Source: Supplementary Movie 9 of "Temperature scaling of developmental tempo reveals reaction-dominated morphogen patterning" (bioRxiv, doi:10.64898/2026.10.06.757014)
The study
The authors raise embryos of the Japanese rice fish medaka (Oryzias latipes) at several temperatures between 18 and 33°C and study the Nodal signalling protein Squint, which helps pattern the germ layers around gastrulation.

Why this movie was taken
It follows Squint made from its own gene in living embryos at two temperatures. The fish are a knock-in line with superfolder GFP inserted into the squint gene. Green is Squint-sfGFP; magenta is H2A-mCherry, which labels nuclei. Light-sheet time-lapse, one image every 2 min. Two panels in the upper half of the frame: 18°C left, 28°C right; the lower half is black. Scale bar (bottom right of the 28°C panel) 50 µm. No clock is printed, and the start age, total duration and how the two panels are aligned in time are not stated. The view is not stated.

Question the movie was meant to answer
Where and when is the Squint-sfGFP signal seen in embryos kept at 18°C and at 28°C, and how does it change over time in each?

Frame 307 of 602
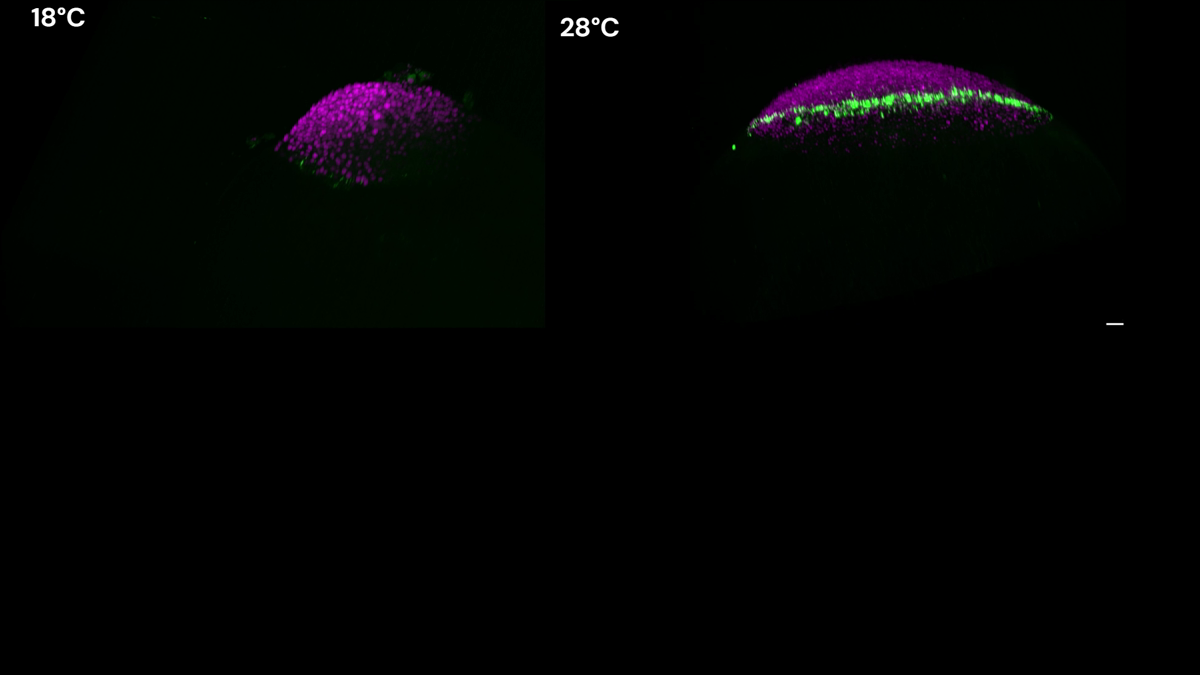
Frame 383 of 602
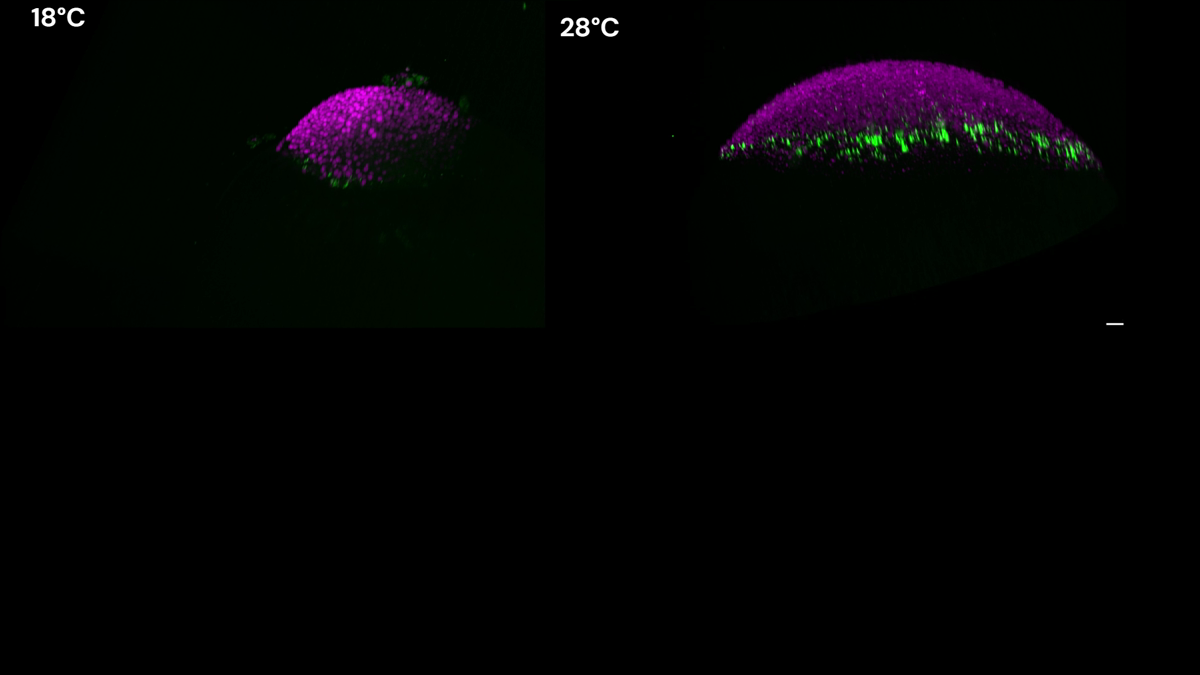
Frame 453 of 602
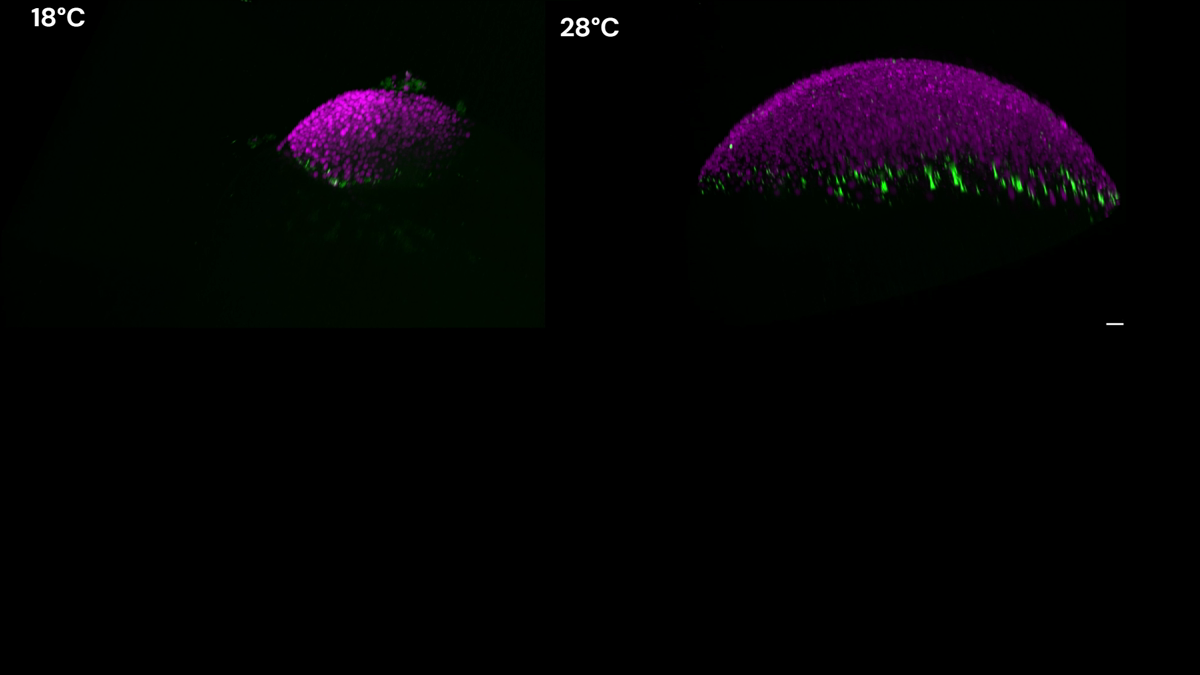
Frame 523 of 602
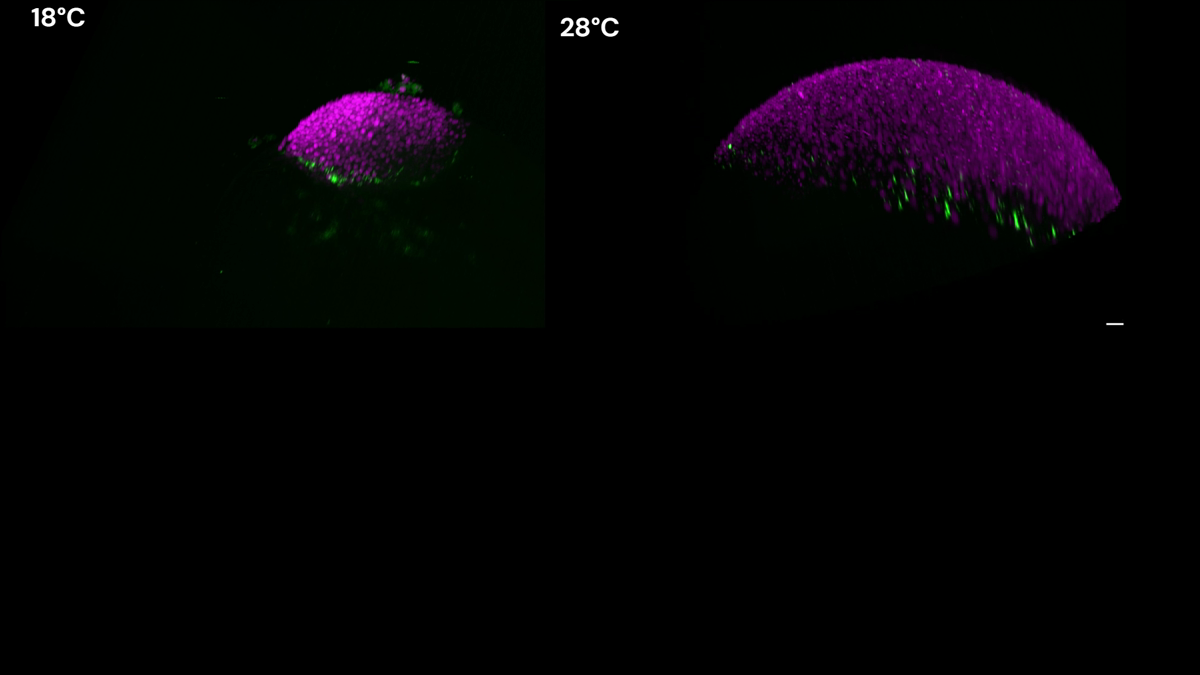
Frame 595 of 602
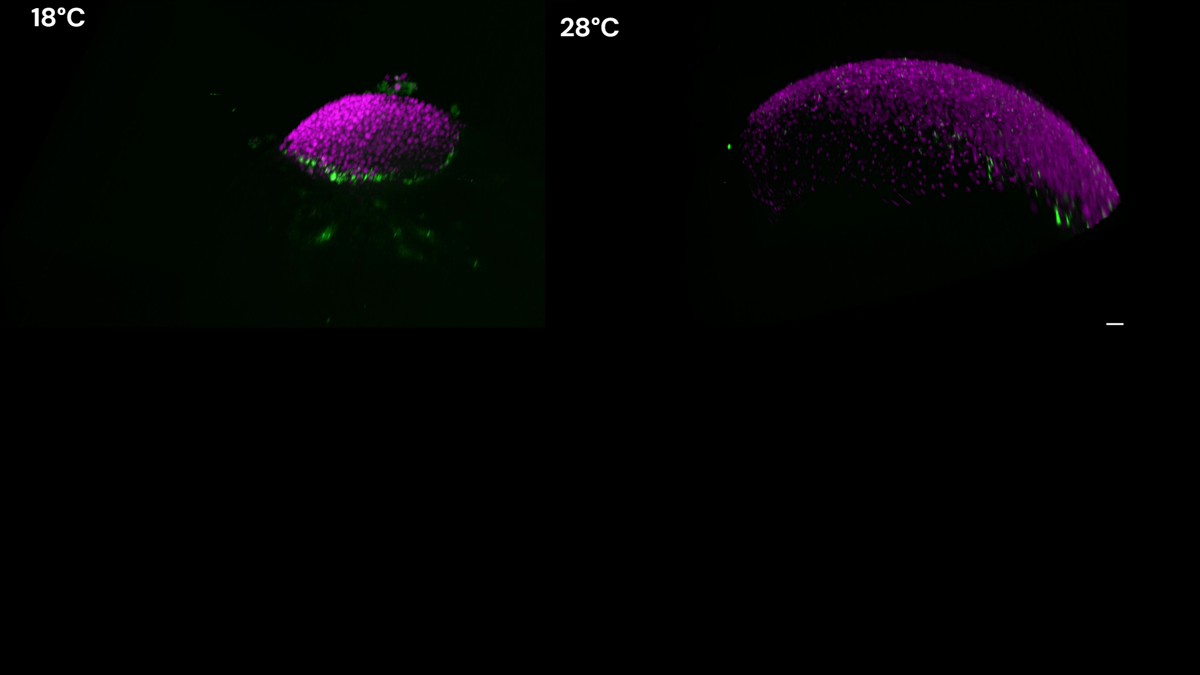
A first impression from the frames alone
A continuous Squint source resolves into a few long-lived emitters carried by epiboly. The near-continuous band at 307 breaks into clumps by 383 and isolated streaks by 453–523, while the brightest clumps keep their order. Loss between them exceeds what modest margin widening would cause. Selective shutdown, perhaps involving Lefty feedback, would make late Nodal signalling depend on few cells. Stretching, internalisation or several emitters blurring together could contribute.

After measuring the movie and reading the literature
Fading Nodal band breaks into uneven streaks
In one medaka embryo at 28°C, the green band of the signalling protein Squint fades as the embryo spreads over its yolk and leaves streaks carried along with the cells; this can be explained by leftover protein being cleared, and nothing shows that a few cells are still producing it.

What cannot be tested here comes first. These files hold no readout of squint transcription, no Lefty perturbation, no unsaturated 3D signal and no second embryo. The claims that a few cells keep emitting Squint, and that Lefty shuts down the rest, are therefore unsupported.

What is seen, in one embryo at 28°C, is that a nearly continuous marginal band of Squint-sfGFP breaks into clumps and streaks during epiboly. The share of the margin with bright green falls from 0.92 at frame 307 to 0.24 at 489, and unevenness (Gini) rises from 0.29 to 0.67. The kymograph shows continuous, diverging traces, as expected if the label rides on spreading tissue. Width in view grows 1.4-fold while green falls three-fold, so spreading alone is not enough, and nuclei fill the gaps.

How many streaks are long-lived? Of 10 traces followed back from 489 to 345, 3 kept at least three quarters of their signal and 5 kept a quarter or less (an eleventh is a fixed bead). In Movie 7, the same embryo seen from another angle, 1 of 8 separable traces kept that much. Brighter regions were not generally favoured: the dimmest third of bins retained most. 'Few' is partly display, since Movie 7 still has about 70 bright objects near the matching time. After frame 497 the embryo moves.

Uniform dimming with stretching and a clipped black level reproduces object number and coverage at 489, but not the brightest streaks or the full Gini rise. Some local unevenness may thus be real. Against that, early clumps are saturated, which mimics persistence, and an unmasked bead slightly inflates the Gini.

The net decay, about 0.7-0.9 x 10^-4 per second on approximate clocks, is no faster than the clearance the authors use for Squint at 28°C, 1.1 x 10^-4. Falling production plus clearance of cell-associated puncta is sufficient; that cause is inferred, not shown. In zebrafish, timed local Lefty feedback is not essential for patterning.

There is no independent repeat: Movie 7 shares a transient yolk glow, bead and blob with this panel, Movie 8 is not usable, and the 18°C panel never reaches the decline.

The preprint already pictures the event: Fig. 4d runs from band to sparse streaks by 8 h after onset, and its text reports puncta and decline. It averages along the margin. What is left is possible patchiness of late Squint in one embryo, a small lead that needs unsaturated 3D imaging, more embryos and late squint RNA.

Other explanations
1. A few cells keep producing while others stop (about 10%). For: 3 of 10 traces in main keep at least 0.75 of their signal, and one dips and recovers (2161 > 876 > 1962). Against: only 1 of 8 in Movie 7, the same embryo; bright-third bins retain little more than the middle third (0.28 vs 0.23) and the dim third retains most, 0.48 (Movie 7: 0.35, 0.25, 0.78); neighbours merging in a column can produce rises; decay is no faster than reported clearance.
2. Locally uneven clearance, uptake or retention of old ligand (about 20%, as an addition to the best explanation). For: peaks above the uniform null; adjacent traces differ; start-end rank correlation only 0.40 (0.56 in Movie 7), where uniform decay predicts near 1. Against: tracker merging lowers that correlation too; saturation.
3. Uniform dimming through a display threshold plus saturation (contained in the best explanation). Matches counts and coverage, not peaks.
4. Puncta clumping, or de-overlap of layers in projection. Cannot be separated without 3D.
5. Lefty feedback as cause: untested here; in zebrafish its timed local action is not essential.
6. Photobleaching alone (unlikely): 18°C brightens under the same interval, and decline time scales with temperature (Fig. 4e). No light-sheet bleaching control was found.
7. Movement out of view: real after about 497 only.

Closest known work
Nearest: the source preprint 10.64898/2026.10.06.757014 (opened). Same event, pictured in Fig. 4d, with decline and puncta reported. Left as new: only that the loss is uneven along the margin, in one embryo.
PMC4887204 (opened in passages): zebrafish Nodal; degradation shapes the gradient, punctate Cyclops, cites Squint half-life about 8 h. Differs: tagged overexpression, no late break-up.
PMC5720593 (opened in passages): Lefty proposed as timer, shown not essential for patterning. Differs: no ligand imaging in the passages read.
PMC13278970 (opened in passages): zebrafish Squint-GFP spots, self-limited Nodal signalling. Differs: ligand expressed from the yolk syncytium, early, no late streaks in the passages read.
PMC9178097 (opened in passages): control of zebrafish squint transcription; nothing on late scattered cells in the passages read.
PMC10565248, PMC8789905 (abstracts only): endogenous Fgf8a gradient; short-range endogenous Nodal in human gastruloids.

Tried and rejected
Blob alignment in main was first misplaced and redone; that trace is contaminated after frame 309, so the embryo match rests on the shape sequence. Bead mask in main was misplaced; the bead trace is removed from the counts by position, but the sums were not rerun. Movie 7 traces sharing an early position (11 of 19) were dropped from the retention count. Bright-versus-dim bins gave no ordering in favour of bright emitters. Duplicate counting gave a sensible clock for Movie 7 (about 366 images, 12 h) but not Movie 9, so Movie 9 times are approximate. Movie 7 rejected as an independent repeat. Searches for late medaka squint found nothing relevant.

